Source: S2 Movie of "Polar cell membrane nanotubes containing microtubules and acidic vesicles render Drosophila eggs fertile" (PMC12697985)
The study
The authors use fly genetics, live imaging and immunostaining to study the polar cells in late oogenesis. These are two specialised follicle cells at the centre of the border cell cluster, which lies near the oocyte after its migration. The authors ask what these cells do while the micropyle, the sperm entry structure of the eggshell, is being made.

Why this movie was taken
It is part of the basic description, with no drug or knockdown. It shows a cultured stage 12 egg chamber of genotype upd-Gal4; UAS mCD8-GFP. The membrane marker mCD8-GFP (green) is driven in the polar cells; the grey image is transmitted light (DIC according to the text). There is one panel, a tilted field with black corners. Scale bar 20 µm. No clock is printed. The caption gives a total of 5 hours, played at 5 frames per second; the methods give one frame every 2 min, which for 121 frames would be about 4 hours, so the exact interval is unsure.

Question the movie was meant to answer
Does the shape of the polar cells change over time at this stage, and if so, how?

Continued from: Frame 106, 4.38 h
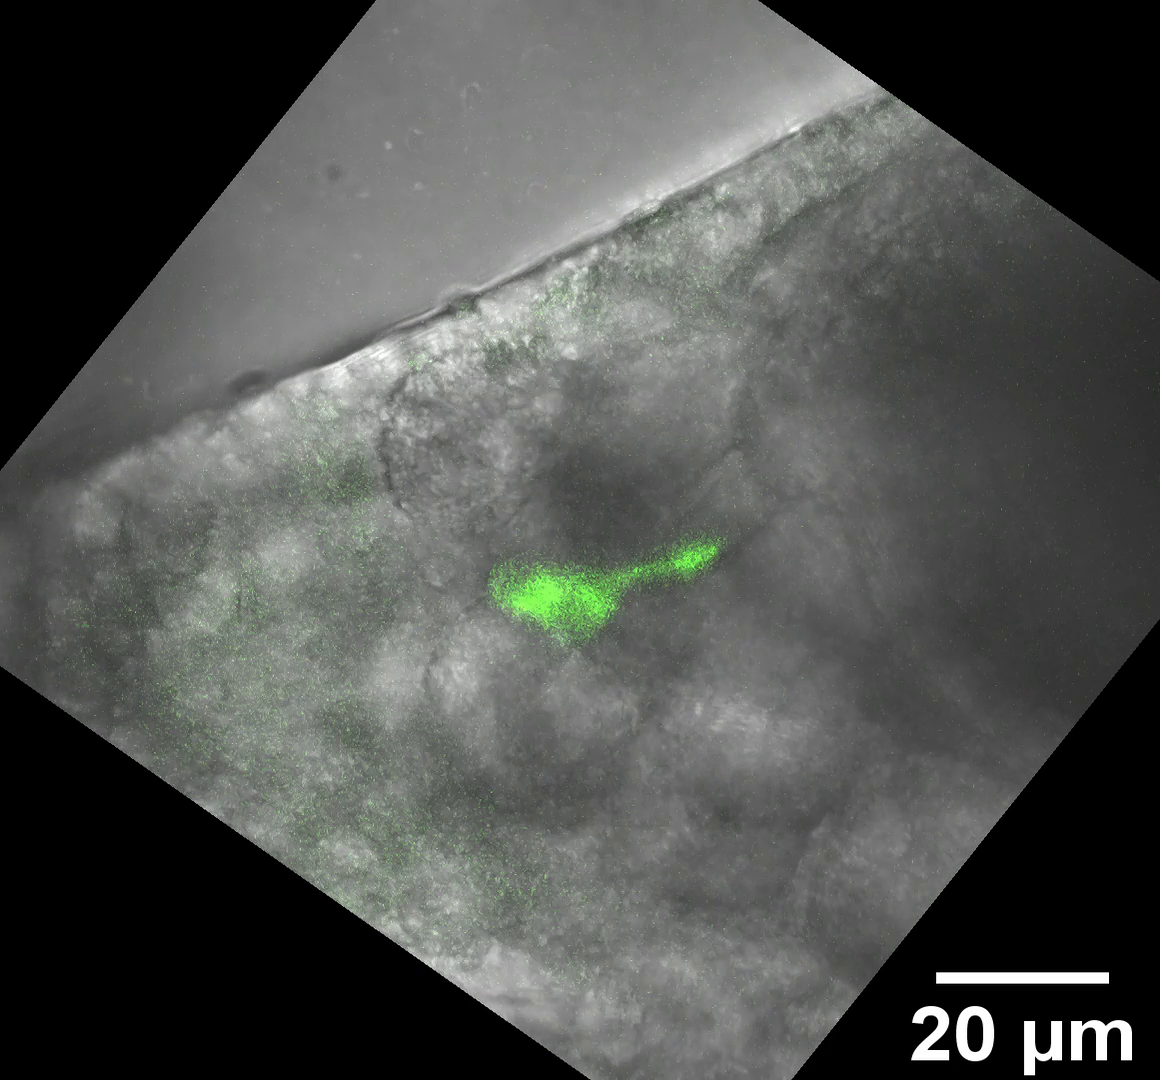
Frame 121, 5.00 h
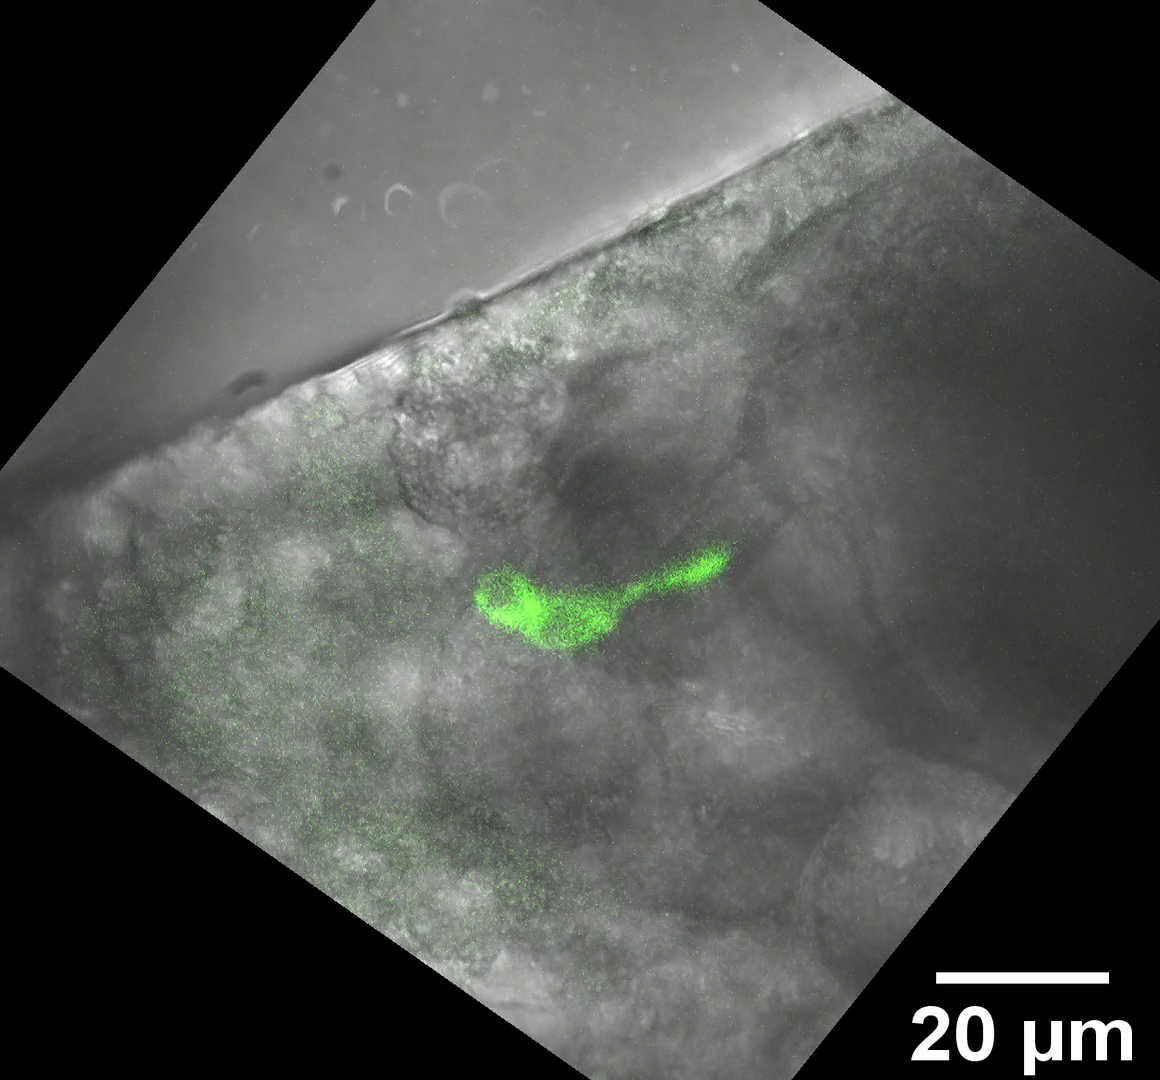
The polar cells stretch further and their two-part body becomes visible. The pair goes from about 27 to 30 µm end to end as the rear draws back about 2 µm, while the tip moves about 1 µm oocyte-ward, almost exactly as the tissue ahead of it does. Finger and body share the gain: the finger lengthens by about 1.5 µm and the body by a similar amount. From about 4.6 h, mCD8-GFP outlines a small rear lobe and a larger front lobe bearing the finger, each with a dimmer centre, probably a nucleus. These are probably the two cells, now arranged more end to end, though a better section may help reveal them.

The large nurse cell profile moves about 1 µm oocyte-ward, opposite to the rear, so nurse cell remnants on that side do not carry the body backward.

The polar cells thus end elongated, a shape that would suit a channel template. From about 2.2 h the pair has gained some 13 µm while its tip has shifted only 1–2 µm against landmarks ahead, so most of the lengthening is retreat and stretching of the body behind a nearly stationary tip. What holds the tip, oocyte contact and eggshell formation remain unshown.

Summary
Two polar cells, the Unpaired source at the border cell core, change from a compact pair with a short taper into an elongated pair with a slender finger pointing toward the presumed oocyte. They are polarised from the start. From 0.04 h, mCD8-GFP also shows a thin thread running about 10 µm beyond the taper. It fades by 1.1 h but returns very faintly, at a steep angle to the finger, from about 1.2 h until about 3.5 h. From about 1.2 to 2.1 h the taper becomes a blunt finger without net lengthening. Body plus finger then grows in small steps, from about 17 µm at 2.08 h to 20 µm at 2.96 h, 24 µm at 3.92 h and 30 µm at 5.00 h. Through this growth the finger's tip stays within 1–2 µm of the same place relative to the tissue ahead. The body recedes from it, the shaft thins from about 3 to 2 µm, and late in the movie two lobes appear in the body. Much of the pair's displacement in the field is whole-chamber movement. A narrow membrane-bounded finger would suit a template that keeps the micropyle channel open. If frames were 2 min apart, all times shrink by about a fifth.

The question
Yes, the polar cells change shape: the pair elongates, a narrow finger becomes distinct, and the body stretches into two lobes. The frames at 0.00, 2.08, 2.96 and 5.00 h show this best. As to how, most of the length after 2.2 h is added between a nearly stationary tip and a receding body, not by a tip advancing toward the oocyte. The finger is also not the early thread thickened, because the thread lies beyond the tip and off its axis. The paper's other unperturbed stage 12 chamber (S3 Movie) likewise lengthens, from about 17 to 21 µm in 2 h, with a finger toward the oocyte. In an apparent single optical plane, tilt and focus still affect length. The movie does not show whether the body retreats actively, is pushed or changes shape on its own, and neither oocyte contact nor eggshell formation is visible.

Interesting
1. The tip stays put while the body recedes. This resembles retrograde axon extension in the zebrafish olfactory placode, where cell bodies move away from anchored axon tips (PMC5561127). The fixed tip is fairly certain in this plane; anchorage and tension are guesses. Laser cutting the thin shaft and measuring recoil, while labelling oocyte, border cells, stretch follicle cells and nurse cells, would test them.

2. Two lobes with dim centres appear from about 4.6 h. The polar cells may shift from side by side to end to end, with perhaps only the front cell bearing the finger. I am moderately confident there are two cells, less so that they rearranged. Mosaic two-colour labelling with a nuclear marker would show which cell contributes.

3. A thin thread coexists with the finger, about 40° off its axis and heading for the weakly labelled surface cells. It may be a second, exploratory polar cell process, or a faintly labelled membrane of another cell. Its presence is certain early and fairly certain up to about 3.3 h; its origin is open. Fast z-stacks with brighter membrane and F-actin markers would follow it.

